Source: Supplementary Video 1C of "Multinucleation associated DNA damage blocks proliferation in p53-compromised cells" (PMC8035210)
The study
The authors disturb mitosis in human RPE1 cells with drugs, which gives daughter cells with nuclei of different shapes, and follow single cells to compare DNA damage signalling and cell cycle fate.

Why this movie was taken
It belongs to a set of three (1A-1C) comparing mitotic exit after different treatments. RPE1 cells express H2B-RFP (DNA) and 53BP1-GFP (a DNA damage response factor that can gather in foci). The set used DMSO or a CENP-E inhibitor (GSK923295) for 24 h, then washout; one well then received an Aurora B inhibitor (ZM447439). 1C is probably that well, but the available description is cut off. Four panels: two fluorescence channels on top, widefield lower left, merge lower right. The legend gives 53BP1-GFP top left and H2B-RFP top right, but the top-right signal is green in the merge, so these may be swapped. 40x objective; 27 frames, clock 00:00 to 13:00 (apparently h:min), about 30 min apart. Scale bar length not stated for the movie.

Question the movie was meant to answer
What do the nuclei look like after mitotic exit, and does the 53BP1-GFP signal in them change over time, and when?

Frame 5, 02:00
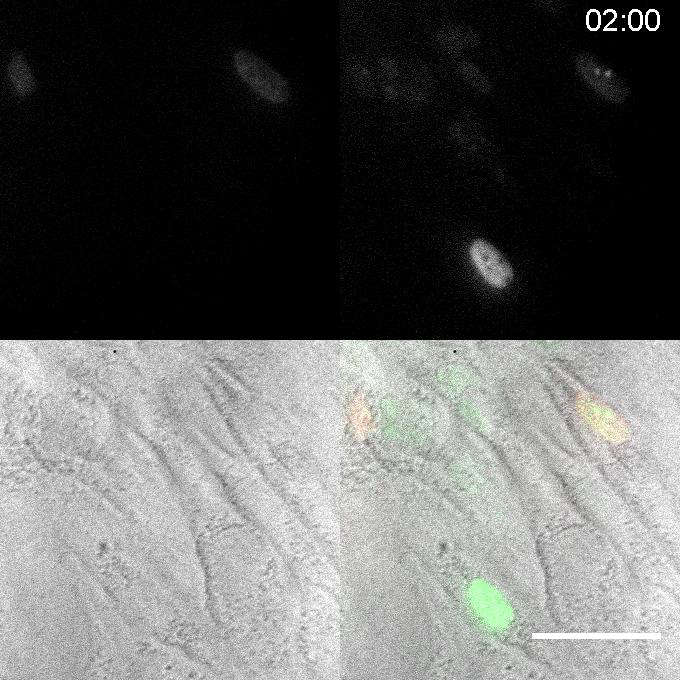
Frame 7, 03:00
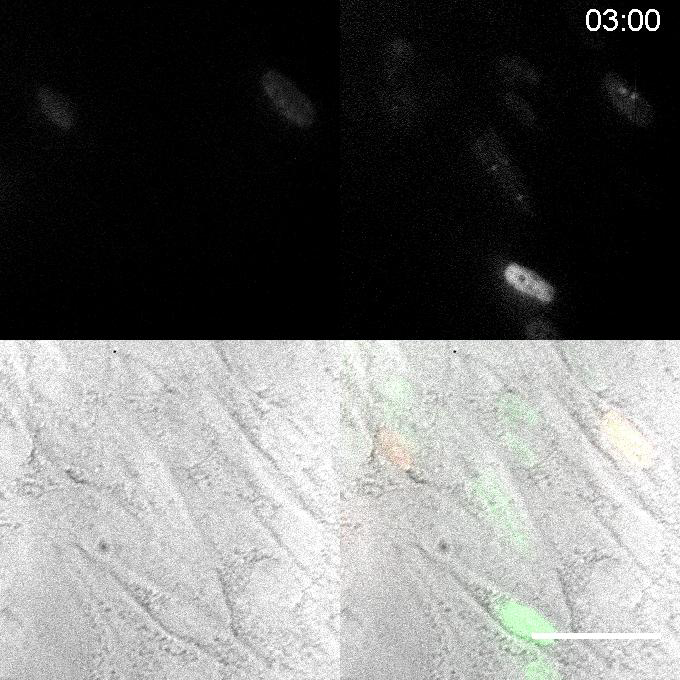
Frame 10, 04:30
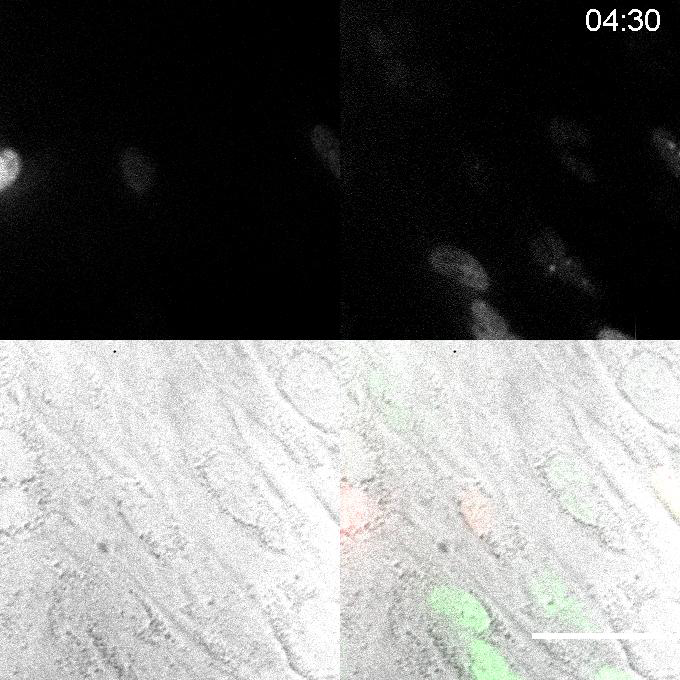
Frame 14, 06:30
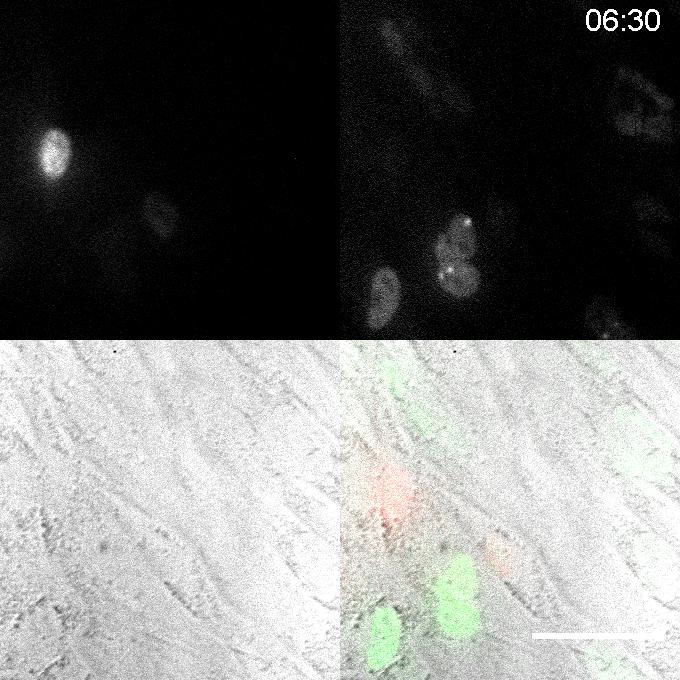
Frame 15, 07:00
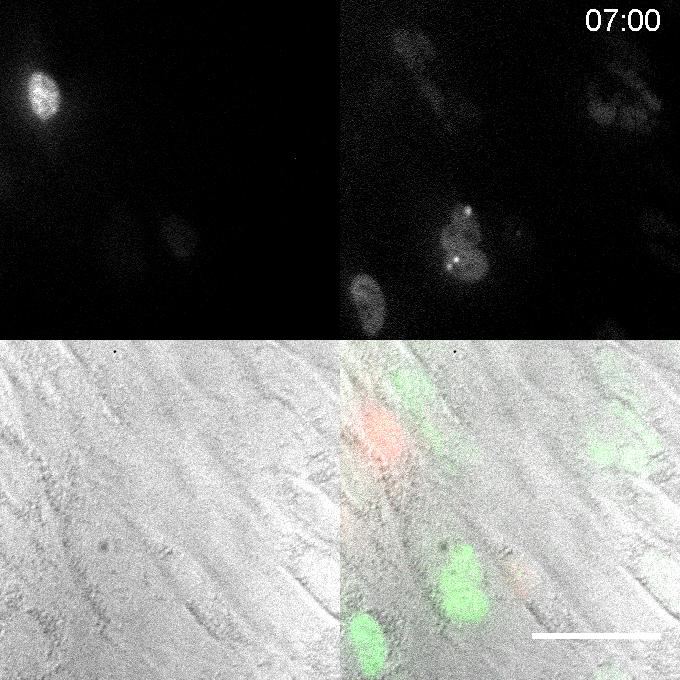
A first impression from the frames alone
53BP1 foci arise together about seven hours after exit, not soon after it. Seen: the cell flattens by 01:30, its dim lobes show no clear focus up to 08:00, then several separated foci are present at 08:30, and more are clear by 10:00. Established: 53BP1 is kept off breaks in mitosis and can load in early G1 (PMC5751214), so damage inherited from mitosis should be marked early. Inference: much of the damage may arise in interphase, for example by envelope rupture or early replication in a badly built nucleus. Near-simultaneous onset in different lobes suggests a trigger acting on the whole cell. Limits: the trace overlaps a neighbour near 03:00, and weak signal could hide early foci.

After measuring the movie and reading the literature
Damage marks appear hours after failed division
In one cell forced out of a blocked division, marks of DNA damage became visible about seven hours later in its lumpy nucleus, which the source paper already reports for this very cell; whether the DNA broke then or was only marked late cannot be told from the movie.

The first reader saw foci of the damage protein 53BP1 arise together about seven hours after a cell left a drug-blocked mitosis, and suggested that the damage arises in interphase. No damage stain, envelope marker or replication marker exists for this cell, so the cause cannot be tested here.

The timing holds in this one cell. It flattens between 01:00 and 01:30 and its dim, lobed nucleus can be followed to the lower right. Nothing exceeds the detection threshold from 04:00 to 07:00; one spot appears at 07:30, none at 08:00, three at 08:30, and they brighten afterwards. Single weak peaks at 01:30-03:00 do not persist and probably are lobes. 'Together' is weaker: one lobe may lead, another spot follows at 09:30, and frames are 30 min apart.

Were earlier foci missed? Spots as bright as those at 08:30 would have been found, and an equally dim neighbour shows foci. Fainter ones scaling with the protein would mostly have been missed before 05:00. In movie 1B the one multinucleate cell behaves alike, with its first focus at 09:00. Both daughters of a DMSO division gain none at the times sampled.

The source paper already contains the finding. Fig 2a shows this cell, the movie description gives 09:00 as onset, and Fig 2d, 2e and Supp Fig 5d plot delayed and increasing foci in many cells.

Two explanations remain close. The authors argue that the response is late: gamma-H2AX foci were present in all 13 multinucleate cells scored 1 h after washout (Supp Fig 4). But those cells were fixed, had no Aurora B inhibitor, and left mitosis at unknown times. New damage during G1 is favoured by the absence of strong foci when they would have been visible. Early replication is unlikely, since 114 multinucleate cells showed no PCNA foci for 14 h.

A side observation is that nuclear 53BP1-GFP rises before foci in both multinucleate cells. Degradation of 53BP1 in prolonged mitosis is known (PMC12815461). Yet refilling alone does not explain the onset: in 1C the level rises only from 35 to 39 as foci appear, and in 1B it levels off while foci keep growing.

Deciding between them needs 53BP1 and gamma-H2AX stained in multinucleate cells fixed at filmed times after exit.

Verdict: real, already reported by the source paper for this very cell; interphase origin undecided.

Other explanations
1. New damage in G1, e.g. envelope rupture in badly built compartments (about 0.4; may coexist with the first). For: strong foci were absent earlier when detectable; foci rise in number for hours (Fig 2e). Against: early gamma-H2AX in the population. Untested: no envelope reporter in any movie.
2. Early replication as source (about 0.05). Against: no PCNA foci for at least 14 h in 114 multinucleate cells. Tetraploid RPE1 cells, by contrast, are damaged in S phase and little in G1 (PMC8986533).
3. One cell-wide trigger (about 0.1). For: two compartments within one 30-min step. Against: staggered threshold crossing. Cannot be resolved at 30 min.
4. Wrong cell (about 0.05). Against: continuous trace and the authors' own assignment.
5. Focus, gain or display artefact (about 0.07). Against: roughly flat neighbour, repeat in 1B. A focus shift of this one cell is not excluded because its H2B-RFP is almost invisible.

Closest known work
PMC8035210 (source, opened): same cell, same timing; delay named in the section title and Fig 2 title. Nothing is left as new in the observation; only the reporter-level measurement (2 cells) was not found there.
PMC5751214 (opened): 53BP1 kept off mitotic chromatin, loads at onset of G1; the expectation this case departs from.
PMC8986533 (opened): RPE1 tetraploids including slippage, live 53BP1; damage in S phase, little in G1; other drugs, and cells that replicate.
PMC4506520 (opened): CENP-E inhibition, breaks mainly 24-48 h after treatment; other cells and clock.
PMC12815461 (opened): 53BP1 degraded in prolonged mitosis via GMCL1; a possible cause of a low pool; no focus timing in the passages read.
PMC13672370, PMC6751209 (opened by word search, no passages returned; abstracts only).
PMC6465242, PMC8605325 (abstracts only): micronuclear rupture and damage.

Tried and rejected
Wrong lineage: rejected by trace and Fig 2a. Global gain drift: rejected by a roughly flat neighbour. Early peaks at 01:30-03:00 as true foci: not persistent, rejected provisionally. Upper-right oval nucleus as a second exit with early foci: the nucleus is intact already at 00:00-00:30 beside the rounded cell, so not usable. Reporter refilling as the sole cause: my own numbers speak against it. Limits: the 1A segmentation merges daughters when they touch and admits other nuclei; 1B values at 10:30-12:00 may include nearby debris; masks in 1C are hand-drawn.

